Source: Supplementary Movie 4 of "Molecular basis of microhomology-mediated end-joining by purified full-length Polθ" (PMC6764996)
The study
The authors purify human DNA polymerase theta (Polθ, a polymerase-helicase fusion) and mutant versions from yeast, and test in vitro how it joins single-stranded DNA ends that share a short matching sequence (microhomology-mediated end-joining, MMEJ).

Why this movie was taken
To watch the labelled DNA under the microscope while an MMEJ reaction runs. There are no cells. The well, coated with BSA, contains 40 nM Cy3-labelled single-stranded DNA (26 nt, with 6 bp of microhomology at the 3′ end), 15 nM PolθΔcen (the central domain replaced by a short flexible linker), ATP, magnesium and dNTPs, at 37 °C. Green is Cy3, so it reports the DNA; the protein is not labelled. Single panel, one fixed field, scanning confocal, 63x objective. Captured continuously after the protein was added, 44 min stated; the printed clock runs from about 2 min 15 s to 41 min 11 s in the usable frames. Scale bar 50 µm.

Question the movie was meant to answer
How is the labelled DNA distributed in the field during the reaction, and does this change over time?

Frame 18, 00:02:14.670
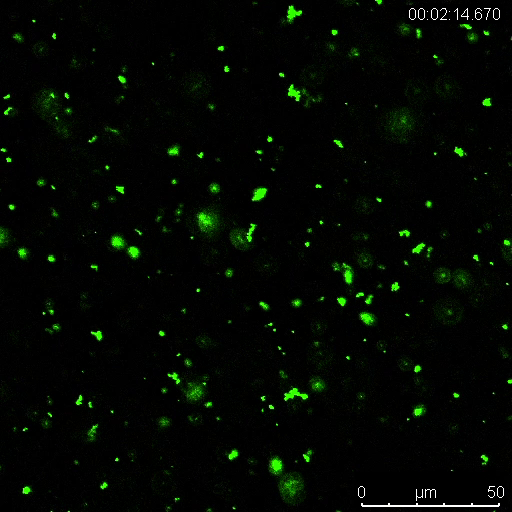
Purified Polθ is joining DNA ends here without cells. In cells, Polθ rescues double-strand breaks whose ends have been trimmed to single-stranded 3′ overhangs: it holds two overhangs together, lets their short matching sequences pair, and its polymerase extends each paired 3′ end across the other strand. The 26-nt Cy3-DNA mimics such an overhang, and two copies can pair through 6 bp. PolθΔcen keeps the helicase and polymerase attached; the helicase has ATP and the polymerase has dNTPs. The movie asks whether the DNA stays dispersed or gathers during this reaction.

By just over 2 minutes, the DNA is already concentrated in many separate particles, from roughly micrometre specks to branched clumps several micrometres across. A single oligonucleotide is only nanometres long, so each particle must hold very many. The study reports that Polθ forms multimeric, gel-like complexes that accumulate DNA, so unlabelled PolθΔcen is probably the scaffold. The ragged outlines suggest particles sticking together without rounding up like fluid droplets. Hazy discs are probably particles above or below the focal plane. The dark surroundings suggest little dispersed DNA, though dilute DNA could fall below detection. Clustering alone does not show that ends have been paired or extended.

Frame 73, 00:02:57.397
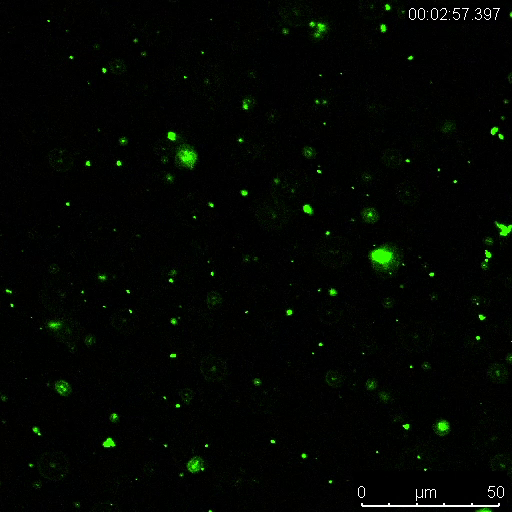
The DNA stays packed in particles, but these are suspended and carried by a steady current instead of being anchored to the BSA-coated glass. The whole set moves together at about 12 µm/s, rising to 15 µm/s, so each assembly crosses the view in roughly 12 s. Diffusion should move micrometre-sized particles only a few micrometres in that time; currents left from adding the protein, or from warming, probably carry them.

Most assemblies keep their form as they travel, including a beaded chain about 12 µm long at 2 min 31–36 s. One pair is a candidate for growth by sticking: from 2 min 47 s two compact clumps about 6 µm apart draw together and share one outline by 2 min 55 s. A linked pair turning end-on, or passing at different depths, would look the same.

The particles in focus become more numerous until about 2 min 20 s and then fall to roughly half, with branched clumps scarcer, although one large, dense aggregate and a branched one remain. A sparser stretch of fluid probably arrives, or larger clumps settle. Release of DNA is less likely, since the surroundings stay dark. The thinning does not show that PolθΔcen–DNA assemblies are dissolving or that end joining has progressed.

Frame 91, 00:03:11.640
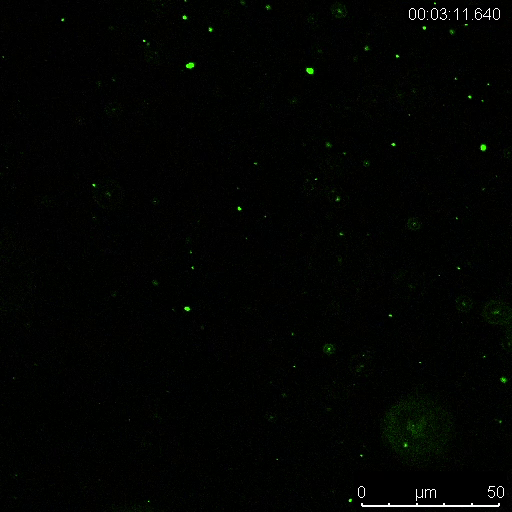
PolθΔcen–DNA assemblies are still being swept through the optical slice by the steady current. Large clumps can be followed frame to frame: two of them, tens of micrometres apart, travel in parallel at about 15 µm/s and leave with their spacing nearly unchanged. Later clumps follow a similar course, perhaps slightly slower. Such shared motion is bulk flow, probably convection or residual mixing, rather than diffusion or helicase activity. The clumps I can track hold together without visibly fusing or breaking up, as expected for cohesive, gel-like material.

Far fewer assemblies remain in view, mostly small specks, and the emptiest region lies on the side the fluid comes from. Particle-poor fluid is therefore probably replacing the earlier crowd, perhaps because larger clumps have settled. The broad, faint disc now drifting through is probably a clump well out of focus, not a swelling or dissolving assembly. Nothing here reports end joining or DNA release.

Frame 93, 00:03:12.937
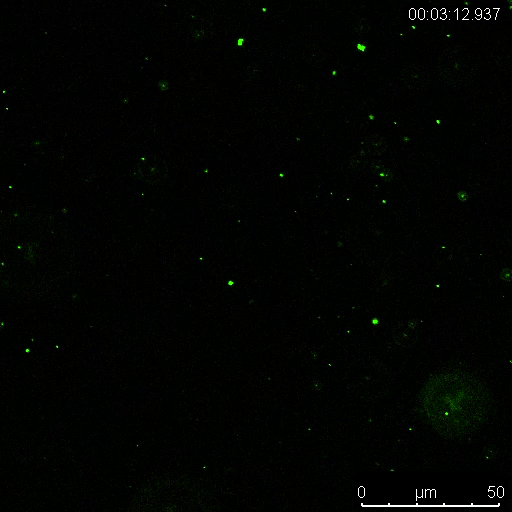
The flow is still carrying the PolθΔcen–DNA assemblies along as intact bodies, and over these 1.3 s the set in view is largely the same. Two dense clumps about 44 µm apart both move roughly 20 µm (about 15 µm/s) with their spacing unchanged. Smaller specks follow nearly the same course, so the motion is independent of particle size, as expected for bulk flow.

The broad disc travels a little more slowly, and a sharp speck overlapping it shifts relative to its centre. The two therefore probably lie at different depths in sheared fluid, and the speck is not bound to that clump. The disc keeps its width, which fits a defocused clump better than a swelling one. Another assembly changes from a ringed blur to a compact spot, probably by moving into focus rather than by gathering DNA.

New specks and faint discs enter from the upstream side, so the incoming fluid is sparse but not empty of assemblies. I see no fusion or break-up.

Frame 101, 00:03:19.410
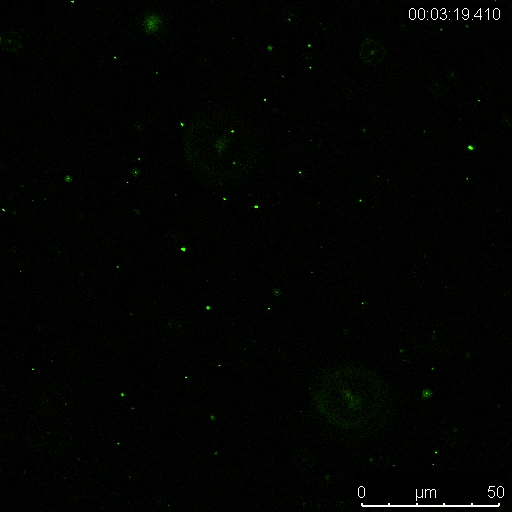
The PolθΔcen–DNA assemblies stay cohesive as the current carries a new set into view; the flow moves them without visibly rearranging them. Two broad discs that were entering from upstream now cross together at about 12 µm/s. They keep roughly constant width (about 30 µm) and spacing (about 105 µm), and the lower one's elongated core keeps its orientation.

Their speed now gives better evidence that the fluid is sheared. A sharp clump just ahead of the lower disc moves at about 15 µm/s, widening the gap between them from about 17 to 27 µm, while a mildly blurred ringed assembly goes at about 14 µm/s. The more defocused assemblies thus lag, probably because they lie in a slower layer, perhaps nearer the glass. The discs are therefore probably large clumps off the focal plane, so the shortage of large clumps in focus need not mean loss of DNA clusters.

I see no fusion, break-up or DNA release, and nothing here reports end joining.

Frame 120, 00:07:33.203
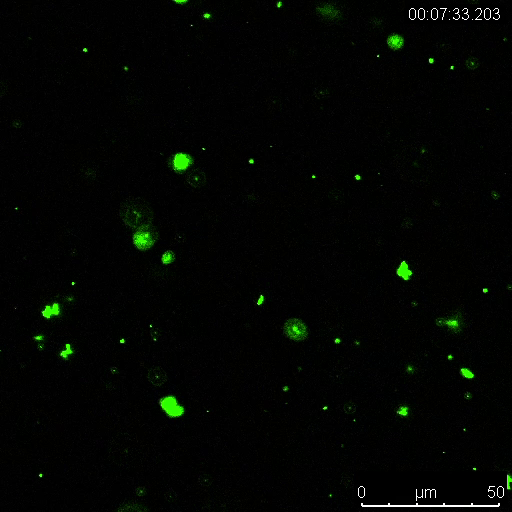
Much more DNA is now in large PolθΔcen–DNA assemblies near the focal plane. Four minutes ago the sharp assemblies were mostly specks of about 2 µm or less; now several dense, lobed clumps are about 5–10 µm across, still among small specks. Collisions in the stirred fluid probably make assemblies stick and grow. The lobes, including a bilobed clump about 10 µm long, fit smaller pieces that adhered without rounding up, as gel-like material would, but I did not see them join.

Growth is not the only explanation. Branched clumps were already present at 2 minutes, and the current could have returned them or settling brought them into the slice. The blurred discs are now mostly about 9–12 µm wide rather than 30 µm, so more large clumps probably lie close to focus.

Either way, the earlier thinning was not a lasting loss of clusters. The dark surroundings show no obvious DNA release, and clustering still does not report end joining.

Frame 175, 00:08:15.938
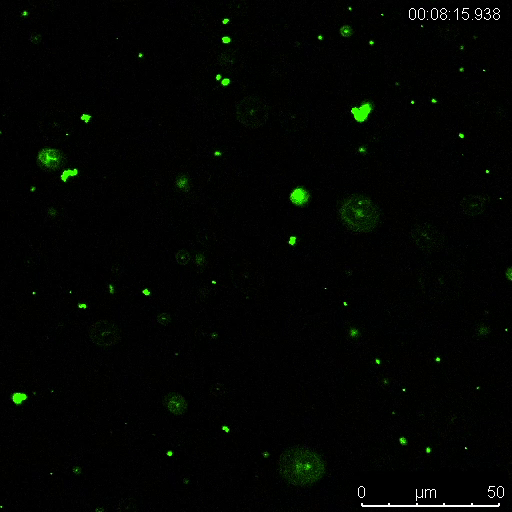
The PolθΔcen–DNA assemblies remain a suspended mixture of small specks and larger lobed clumps, with no clear net growth or loss over these 43 s. The current still runs at about 14 µm/s, so it brings a new set into the slice about every 10 s, and individual clumps can be followed only while they cross. Sharing an outline does not prove sticking: from about 8 min 8 s a small group of clumps overlaps into one body for a few seconds, then parts again into two, so at least those were probably passing at different depths.

Large sharp clumps are common at first, become scarce around 8 min, and then a few return, including a lobed one about 8 µm across, no bigger than the largest at the start. Such quick swings fit patchy sampling of a mixed suspension better than assembly and disassembly. They weaken my earlier case for growth, because a single view can over-represent large clumps. Several blurred discs are now about 15–17 µm wide, so some large clumps probably lie farther from focus again.

The lobed outlines persist across the different clumps, consistent with gel-like sticking, and the dark surroundings still show no obvious DNA release.

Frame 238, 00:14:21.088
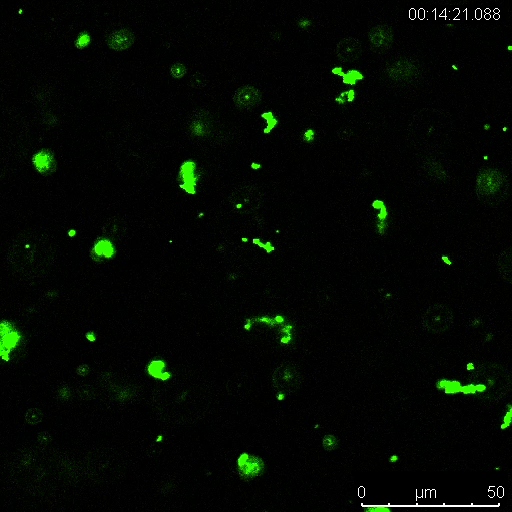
The PolθΔcen–DNA assemblies have probably grown by sticking together. Until 8 min 48 s the suspension shows no steady trend: specks of 1–2 µm dominate, with a few clumps reaching about 9 µm. By 14 min 21 s, after more than five minutes without usable frames, many assemblies exceed 10 µm at once. They include a straight chain and an arched one, each about 18 µm across, and specks are scarcer.

The arched chain looks like beads of about 2 µm, close to the earlier specks, so specks and small clumps were probably its building blocks. Particles that adhere on contact and cannot rearrange form such open chains, whereas liquid droplets would round up. This fits a gel-like protein–DNA network, though I saw no joining.

Settling could also have brought large clumps into this slice, but this shift goes well beyond the earlier swings and revives the case for growth that I had weakened. It still does not show that ends were paired or extended.

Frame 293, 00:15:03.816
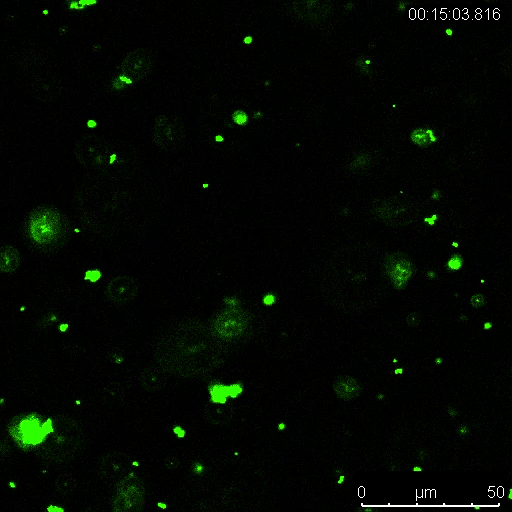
The PolθΔcen–DNA assemblies survive transport as cohesive, open networks, but their outlines change as they travel. The current now heads almost at right angles to its course at 8 min, at about 13 µm/s. Over the first 6.5 s I can follow the arched chain, the straight chain and two neighbours; their thin, bead-like links hold, while the straight chain becomes kinked. A dense clump shortens from about 11 to 8.5 µm and broadens in 5 s. Tumbling in the sheared fluid is the simplest cause, but a gel contracting into a rounder form would look alike.

From 14 min 39 s a beaded chain and a branched clump close the gap between them and look continuous by about 14 min 47 s. This is a candidate for joining, or one bent body whose link comes into focus.

Other assemblies include a clump about 15 µm across with dark gaps inside and a dumbbell about 14 µm long with a narrow bridge. Droplets would tend to round up and erase such gaps and bridges.

By the end, fewer large clumps are in focus and specks are common again, so their scarcity in the previous note was probably patchy sampling. Recurring clumps over 10 µm still favour growth, with settling an alternative. I see no break-up or obvious DNA release.

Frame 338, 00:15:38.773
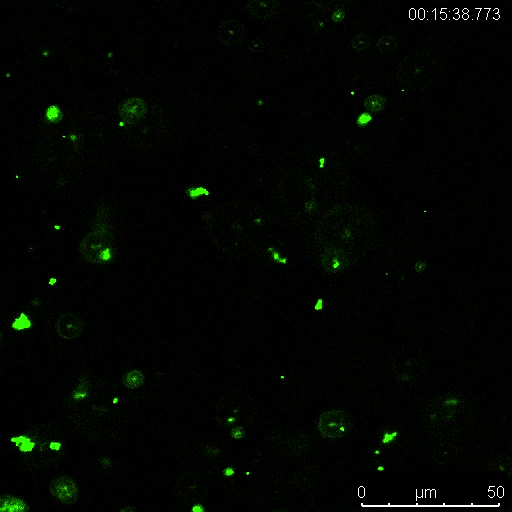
The PolθΔcen–DNA assemblies keep passing through the slice as a mixed suspension, with no sign of continued growth over these 35 s. The current still carries them at about 12 µm/s, so I can follow each for only about 15 s, and I find no secure joining.

Large assemblies are commonest early, when a lobed pair about 18 µm across passes at 15 min 10 s. From 15 min 20 s few sharp clumps reach 10 µm, and most of the larger ones are about 7–9 µm. Part of the rise seen at 14 min was therefore probably a patch rich in large clumps, though the biggest could also be settling out of the plane. Growth is not cancelled, however: the typical sharp assembly is still about 2.8 µm long, against 2.1 µm around 8 min, and roughly a quarter exceed 5 µm, against about 15% then.

The architecture is more constant than the size. Zigzag, arched and beaded forms recur, including a thin beaded chain about 8 µm long at the end, so adhered pieces often fail to round up, as expected for a gel. The surroundings stay dark, giving no sign that DNA is being released.

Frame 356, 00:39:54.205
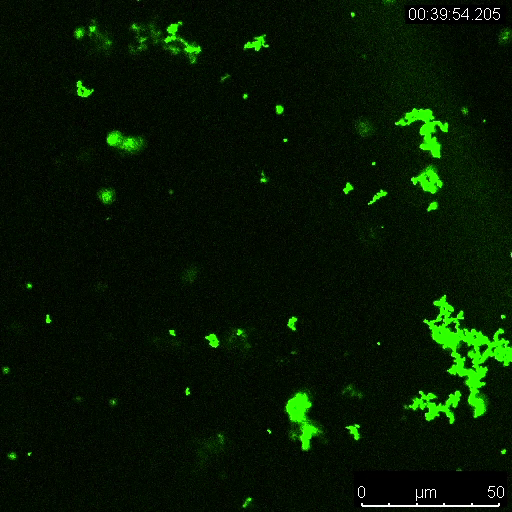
The PolθΔcen–DNA assemblies have very probably grown by joining into much larger networks during the 24 minutes without usable frames. The largest now spans at least 45 µm and runs out of view, and several others reach about 20 µm, whereas most large clumps at 15 min were 7–9 µm. Settling could bring such networks into the slice, but clumps must still have joined somewhere to build them.

Knobbly branches, narrow bridges and open gaps suggest clusters colliding and sticking, a gel-like architecture that has not rounded up. Small specks persist, so assembly is incomplete, or new specks still form.

The surroundings are clearly brighter everywhere: even the darkest areas give several times the signal of the earlier frames, and a broad haze adds to this beside the upper large clumps. The graininess of this signal relative to its strength is like that seen before, so higher detector gain is unlikely. More excitation, light from a nearby surface or out-of-focus aggregates could all raise it, as could dispersed DNA, so it is not clear evidence of DNA release. Whether the gathered ends have been joined remains unseen.

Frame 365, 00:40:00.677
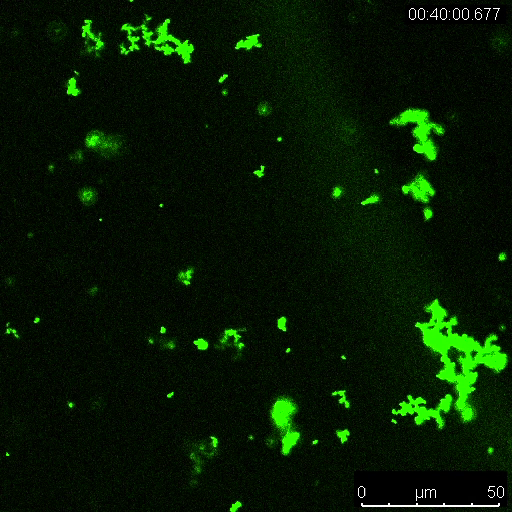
The large PolθΔcen–DNA networks hold together while being carried only slowly. The current has weakened to about 0.5–1.2 µm/s, from roughly 12 µm/s at 15 min, so I can follow nearly every assembly. The largest network drifts about 3 µm with its branches, gaps and bridges unchanged, and is now seen almost whole, about 33 by 45 µm. Its smaller neighbour stays visibly separate, and I see no clear joining or break-up.

Dim fragments near the far edge resolve into a branched chain about 26 µm long, while a paired clump and some specks blur. Such changes in assemblies of all sizes suggest a shift in depth or focus, not DNA gain or loss.

The haze crosses the field as an unbroken band at about 5 µm/s, faster than the networks and undisturbed by them. It is therefore not DNA shed by neighbouring clumps. A large defocused aggregate in faster fluid is possible; a streak of dispersed DNA, or an optical effect such as a fringe moving as focus drifts, would also fit.

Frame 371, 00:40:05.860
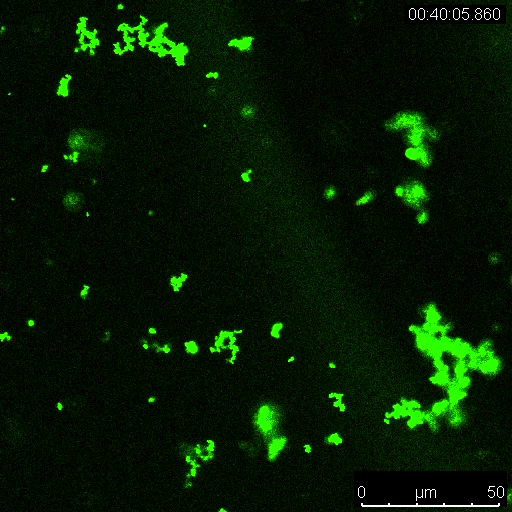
The large PolθΔcen–DNA network may be meeting its smaller neighbour, which would be a candidate for growth by sticking. It drifts only about 2–3 µm in 5 s, but its lower arm shifts farther than its top, narrowing the gap until the two nearly touch. Slight rotation could do this. Blur, or a connecting branch entering focus, could too, so I would not yet call it joining.

Downstream, several dim assemblies sharpen into open, beaded chains and arches, while the upstream clumps and the network's far side blur. Specks and networks both change, so a shift in relative depth is likelier than DNA gain or loss.

The haze band sweeps past at about 4–5 µm/s, against 0.4–1.3 µm/s for the assemblies, and still spans the field. My defocused-aggregate reading now looks less secure: it would need an object, or a string of them, over 150 µm long. A sheared streak of dispersed DNA is as plausible.

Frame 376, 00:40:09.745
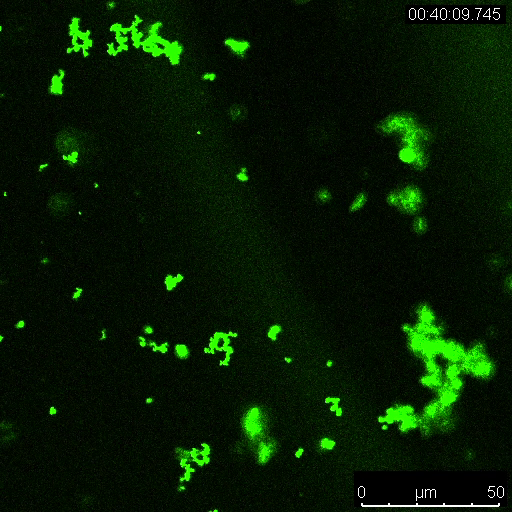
The PolθΔcen–DNA networks remain cohesive, and the possible contact I flagged between the largest one and its smaller neighbour has neither been secured nor lost. Both drift about 2–3 µm in 3.9 s, and their nearly touching edges stay together, while the small beaded chain just beside them moves only about 1.5 µm. Moving in step is compatible with adhesion, but two nearby bodies in the same slow layer could do this too. The junction is also blurring, so joining remains unproven. A tiny bead at the neighbour's tip now stands slightly apart. It may have detached, though rotation or a link leaving focus could look the same.

Several blurred assemblies travel at about 1.2 µm/s, against roughly 0.2–0.7 µm/s for most sharp ones, so the fluid is still sheared, with focused clumps now in the slower layer.

The haze sweeps on at roughly 5 µm/s, and a second haze enters upstream. Recurring streaks of dispersed DNA or distant aggregates could both explain this; neighbouring networks show no matching loss.

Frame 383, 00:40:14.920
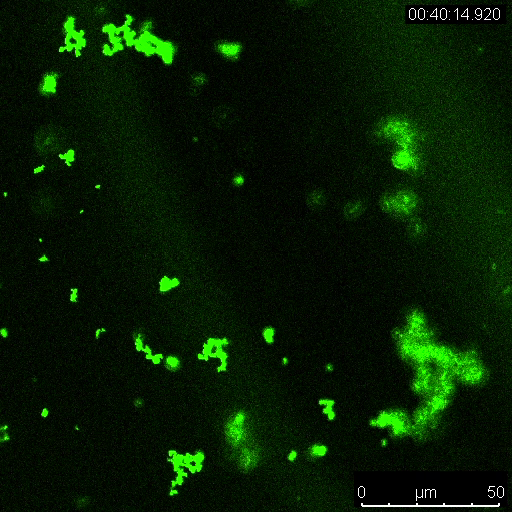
The PolθΔcen–DNA networks still move as cohesive bodies, and the largest one and its smaller neighbour remain in step. Each drifts about 3.5 µm in 5 s (0.7 µm/s) with edges nearly touching, which makes adhesion a little likelier, although a shared fluid layer and the spreading blur still leave it unproven.

The tiny bead has moved away from the neighbour's tip on a different course, widening the gap to roughly 6–8 µm. If it is the same bead, the hidden link I considered is now unlikely: it was either barely attached or merely passing. The large networks show no comparable loss.

A few specks at the downstream edge barely move, while defocused clumps travel about 1.4 µm/s, so the focused specks probably lie close to the glass. Downstream chains sharpen and a broken-looking one now appears continuous, probably through rotation or focus rather than new joining.

The first haze keeps moving at about 4–5 µm/s and the second broadens in behind it. Their source stays unresolved, and end joining unseen.

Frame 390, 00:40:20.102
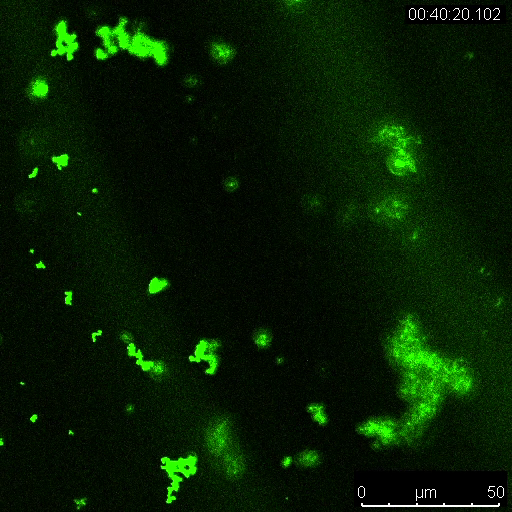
The largest PolθΔcen–DNA network and its smaller neighbour remain closely apposed while turning slightly, which makes adhesion somewhat likelier. The network's top drifts about 3.5 µm and the neighbour about 5.5 µm, yet their junction does not open because the lower arm also moves farther than the top. A linked pair would rotate this way, but shear could also carry separate bodies along like this.

The tiny bead now lies against the neighbour's underside, so its separation in my last note was no evidence against attachment. The faster neighbour is catching up with it, and they may only overlap in depth. Similarly, a round clump closes on the end of a beaded chain but blurs as it does, so it is more likely passing above or below than sticking.

Many upstream clumps blur while downstream specks stay sharp, which suggests a depth change rather than DNA loss. The second haze is now a band parallel to the first, so flow probably shapes both, but their source remains unclear.

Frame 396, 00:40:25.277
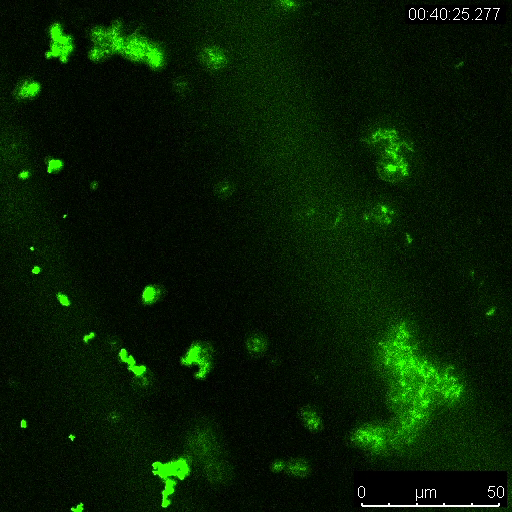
The largest PolθΔcen–DNA network stays coherent, and its open architecture shows better as finer strands and dark gaps resolve inside it. Its top and its smaller neighbour each drift about 4 µm in 5 s, still closely apposed. This persistence is compatible with adhesion, but the blurred junction still cannot prove it. Other upstream assemblies also sharpen from diffuse patches into convoluted strands, while midfield and several downstream clumps blur, so depth is changing.

Depth is not the whole story, however. When these upstream assemblies were last sharp, near 39 min 54 s, much of their signal was at the display's limit; now, sharpening again, they are well below it. Detected Cy3 signal has therefore fallen, probably through bleaching or weaker excitation or collection. The strands also show better because they no longer saturate the image.

The round clump that approached a beaded chain now fades and slides around the chain's end instead of moving with it. It was therefore probably passing at another depth, as I suspected, and not sticking.

The second haze advances at roughly 5 µm/s, still faster than the networks. Sheared dispersed DNA, remote aggregates or an optical fringe remain possible sources; none reports completed end joining.

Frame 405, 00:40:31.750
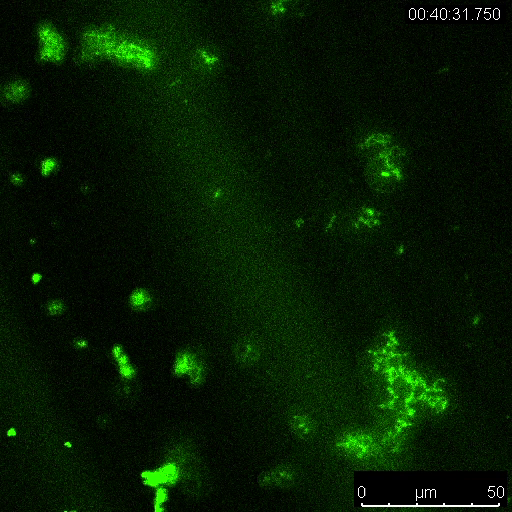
The largest PolθΔcen–DNA network is a sparse, branched scaffold, not a solid mass. As it comes into focus, its diffuse body resolves into kinked strands about 1–2 µm thick around open gaps, while its overall outline barely changes. The earlier fill was probably partly light from strands at other depths and partly saturation of the image, which hid the gaps. In other colloids, particles that stick on contact and cannot rearrange build such open structures, so this fits gel-like growth.

The sharp strands are much dimmer than the network was when last in focus at 40 min. Bleaching or loss of excitation or collected light would explain this; DNA release is less likely, because the outline is preserved and the dark areas have not brightened.

The network's top and its smaller neighbour each drift about 5–6 µm in 6.5 s, still in step. However, the lower arm fades toward the neighbour, which stays blurred, so any link is probably out of plane and remains unproven. Downstream, a beaded chain about 10 µm long turns by roughly 20° without bending apart.

Many downstream clumps blur and some specks fade, as expected for a changing depth of section. The second haze advances at about 4 µm/s, still of unknown source.

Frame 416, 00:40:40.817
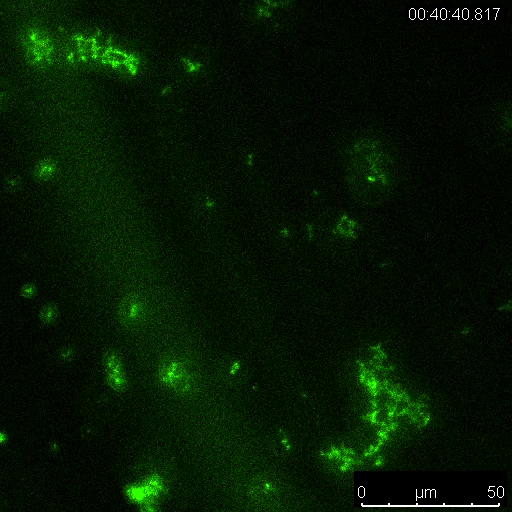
The open architecture is not unique to the largest PolθΔcen–DNA network, and it is stable. Downstream, the branched chain about 26 µm long that was sharp at 40 min, and has since blurred into a chunky mass, returns as thin strands and loops in the same arrangement. A smaller upstream clump shows as an open ring about 8 µm across. Clumps that look dense here can therefore be sparse scaffolds seen out of focus or saturated, as expected when pieces stick without compacting.

The largest network and its neighbour each drift about 6–7 µm in 9 s, still in step. The neighbour and lower arm now sharpen together, so they lie at similar depth and their closeness is not just overlap. A narrow dim gap remains between them: adhesion is plausible, but any link is thin or out of plane.

A hazy disc sharpens into a small bead cluster while other clumps dissolve into halos, which fits changes in depth. Sharp assemblies nevertheless keep getting dimmer across the whole field, first upstream and now downstream, so detected signal is falling as well. The second haze passes at about 4–5 µm/s, its source still unknown, and dark areas gain no signal that would suggest released DNA.

